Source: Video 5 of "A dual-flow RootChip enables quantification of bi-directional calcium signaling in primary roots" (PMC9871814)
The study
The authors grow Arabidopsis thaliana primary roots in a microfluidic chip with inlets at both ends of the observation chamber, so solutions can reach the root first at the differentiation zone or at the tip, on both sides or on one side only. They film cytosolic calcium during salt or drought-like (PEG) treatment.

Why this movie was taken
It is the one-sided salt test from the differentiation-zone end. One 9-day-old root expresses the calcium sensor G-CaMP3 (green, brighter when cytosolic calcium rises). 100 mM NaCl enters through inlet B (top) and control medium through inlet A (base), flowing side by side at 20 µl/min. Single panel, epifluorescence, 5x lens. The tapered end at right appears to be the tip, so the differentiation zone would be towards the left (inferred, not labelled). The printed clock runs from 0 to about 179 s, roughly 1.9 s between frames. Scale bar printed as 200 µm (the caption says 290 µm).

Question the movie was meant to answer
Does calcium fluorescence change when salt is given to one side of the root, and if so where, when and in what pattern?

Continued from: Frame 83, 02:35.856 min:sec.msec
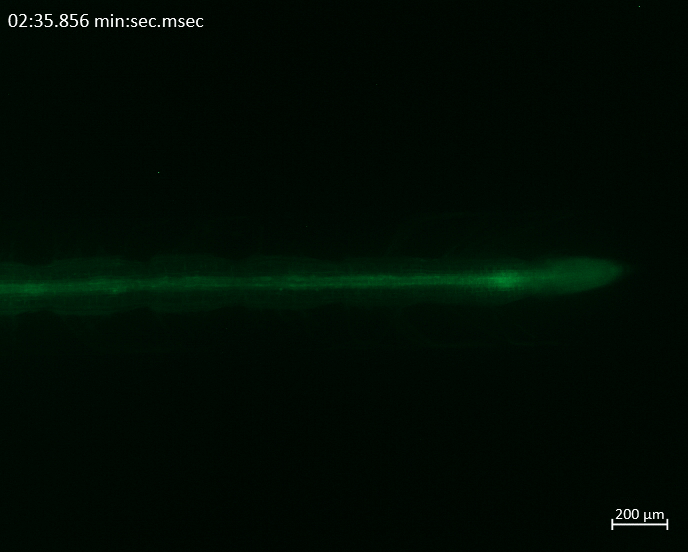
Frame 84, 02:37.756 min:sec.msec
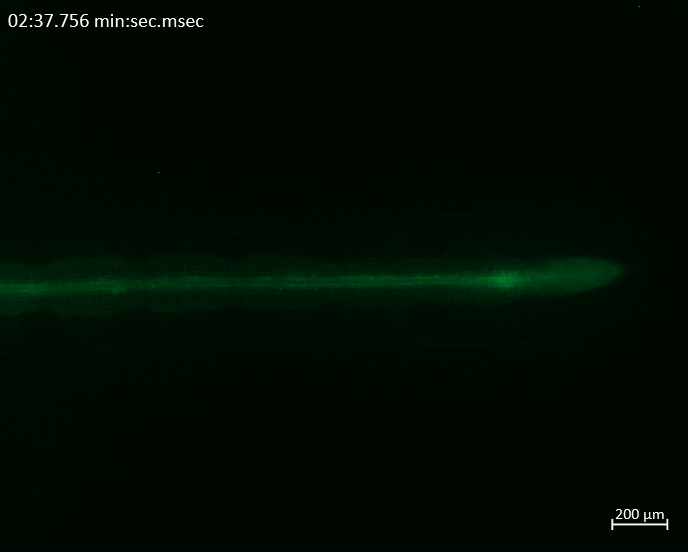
The root did not visibly change its calcium over these 1.9 s. G-CaMP3 dims by about 6% in the stele, core, flanks, meristem and cap alike, and the empty medium dims with them, so this is a drop in illumination rather than a response. Relative to one another the tissues are unchanged: the flanks stay dim, the interior stays brighter, and no front or one-sided rise appears.

An interval this short adds little to the earlier reading, but it does not contradict it. Quiet calcium also need not mean that the cells have stopped responding to salt. In other work, the salt-induced calcium signal is decoded by sensors such as SOS3, which activates the kinase SOS2 and, through it, the sodium exporter SOS1 (PMC8494787), and G-CaMP3 would not report that later activity. Whether it is under way here cannot be seen.

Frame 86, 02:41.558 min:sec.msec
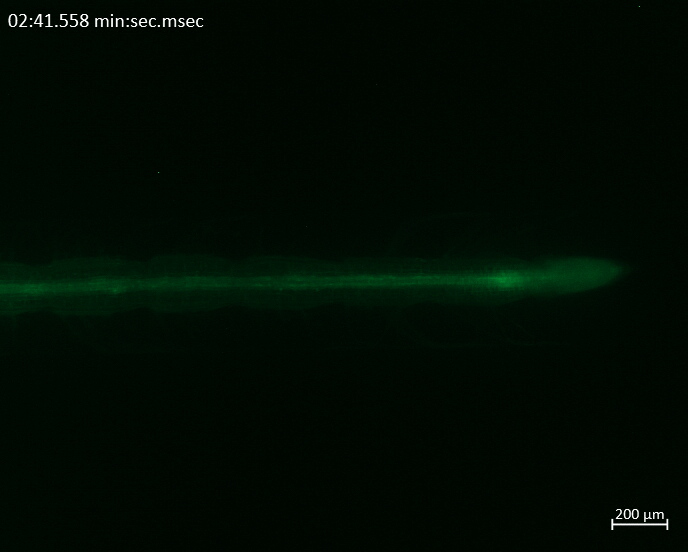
The root stays quiet, with no visible response over these 3.8 s. The illumination remains low, and against that the outer tissues of both flanks, the meristem and the cap hold steady. G-CaMP3 in the stele and in the core of young vascular and neighbouring cells slips by only 2-3%, continuing the slow inner easing. No front or salt-side rise appears.

This quiet does not prove that every outer cell is back at its resting level. In other work, G-CaMP3 binds calcium half-maximally near 330 nM and with a steep response (PMC4630588), whereas resting plant cytosol holds roughly 100 nM. A small sustained elevation on the treated flank, where salt may still be entering, could therefore go unseen, particularly in vacuolated cells with little cytosol and under the glow of the stele.

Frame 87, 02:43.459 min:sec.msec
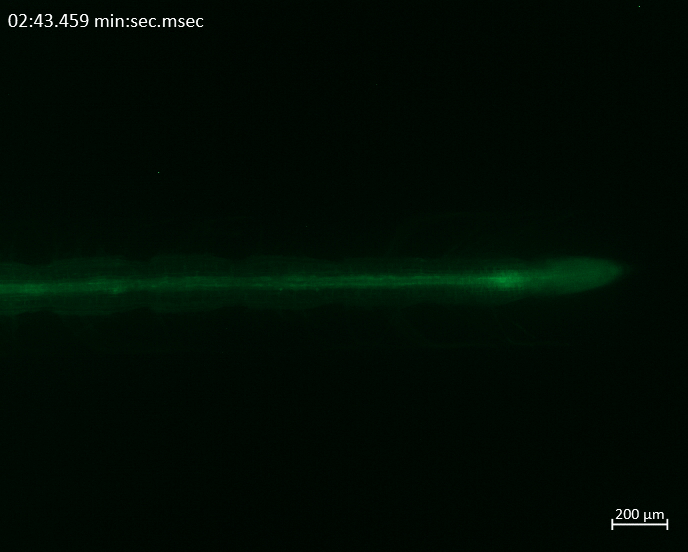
The root shows no calcium response over these 1.9 s. G-CaMP3 gains about 7% on both flanks and in the stele and core, with slightly more in the meristem and cap, and the empty medium brightens by a similar amount. A rise shared by all tissues and by the medium means that the illumination lost at 158 s has returned, which also makes cell outlines and root hairs look crisper.

Renewed calcium entry on the salt side would raise that flank more than the rest of the root, and it does not: the salt and control flanks gain equally. So the faint outlines that reappear in the salt-side cortex or epidermis are not the beginning of a second response, although outlines there were the first sign of the real one. The core of young vascular and neighbouring cells keeps its position, and nothing spreads from one region to another.

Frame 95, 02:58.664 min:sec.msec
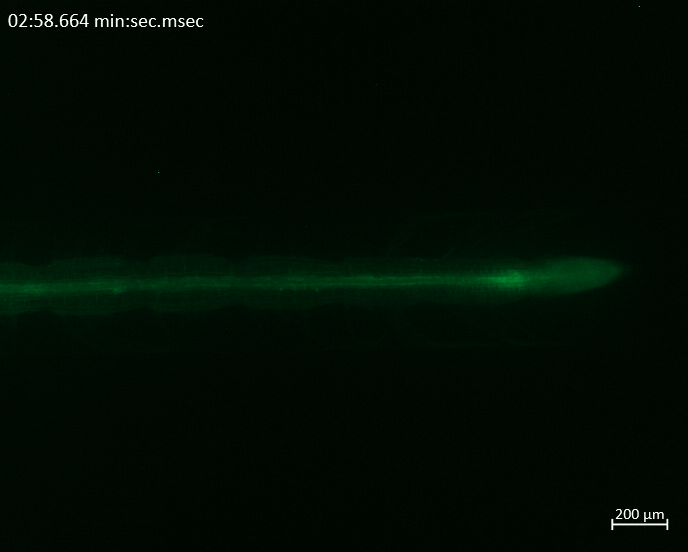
The root ends the recording with quiet outer tissues and a signal still moving slowly through its core. Over these 15 s G-CaMP3 weakens by about 7% along the stele and by 3-4% on both flanks, with no second salt-side rise. The core of young vascular and neighbouring cells fades on its shootward side and gains about 5% on its tipward side, so its brightest point shifts from about 0.45 to 0.40 mm behind the tip. The meristem beyond it and the cap hold nearly steady.

Across the movie, the response has two phases. A strong transient starts near 26-28 s on the salt side, where it is nearly simultaneous along the root, and roughly doubles the signal by about 40 s. It reaches the control side later, progressing there from the short cells toward the older tissue, which peaks near 57 s; the cap's apex responds too. A weaker, slower rise then appears in the stele from about 80-95 s and creeps toward the tip. The order favours salt delivered by flow to one flank, followed by relay or mixing across the root, but the frames cannot separate these.

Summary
Root cells keep cytosolic calcium low. Salt can open calcium channels, and pumps and exchangers then restore the resting level. In this root, G-CaMP3 starts dim and shows no rise through 25 s. From about 26-28 s the salt-side outer cells brighten nearly together along the root, to about twice their resting level by 40 s. The control side follows later: first the short cells behind the meristem, then the elongated region, then the oldest tissue, which peaks near 57 s. The short cells peak highest, about 2.4 times rest at 42-44 s. The cap's apex about doubles by 46 s, while the meristem gains only about 40%. Each flank then recovers in the order it rose, the salt side first, and both are near rest by about 118 s. A weaker second rise appears in the stele from about 80-95 s and creeps toward the tip, ending as a compact core about 0.40 mm behind it. Focus drifts slightly and the lamp dips briefly several times, but total light from the root rises about 1.7-fold, so refocusing cannot explain the response.

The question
Yes. G-CaMP3 rises after salt is given to one side, starting near 26-28 s and reaching an overall high near 46 s. The pattern is salt side first, then the core, then the control side, which lags by a few seconds near the tip and by up to about 15 s at its peak in the oldest tissue. The 34 and 36 s frames show the salt-side lead, the 57 and 64 s frames the reversed bias. The salt flank responds along its length within 1-2 s; the control flank shows a front running away from the tip at about 200 µm/s by the printed bar. In the study's control-medium run from the same end (Video 9), the signal only drifted down by about 8%. Salt arrival is invisible and this is one root, so relay between cells and salt mixing across the streams remain unresolved.

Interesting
1. The control flank responds from the short cells toward the older root, against the expected direction of flow. Calcium relay could do this, but so could salt mixing across the streams, which would be most complete downstream. I am confident of the order, not of its cause. Adding a dye to the salt stream, and repeating with a channel blocker on the control side, would separate them.

2. The stele brightens a second time and its high moves tipward at some 5-10 µm/s, after the outer tissues have quietened. Light summed across the root also rises there, and the control run shows nothing similar. The stele also brightens late when salt is given to both sides (Video 1). A real late calcium signal is fairly likely; sodium or osmotic change reaching the interior may drive it. A stele-specific ratiometric sensor with confocal stacks, comparing NaCl with equal-osmolarity sorbitol, would test this.

3. The cap's apex roughly doubles its signal between 26 and 46 s and then fades, far more than the meristem beside it. Cap cells may sense the salt directly as it passes the tip. The apex also brightens during salt in Videos 1 and 3, so my confidence is moderate. High-magnification imaging with a calcium-insensitive reference would test it.

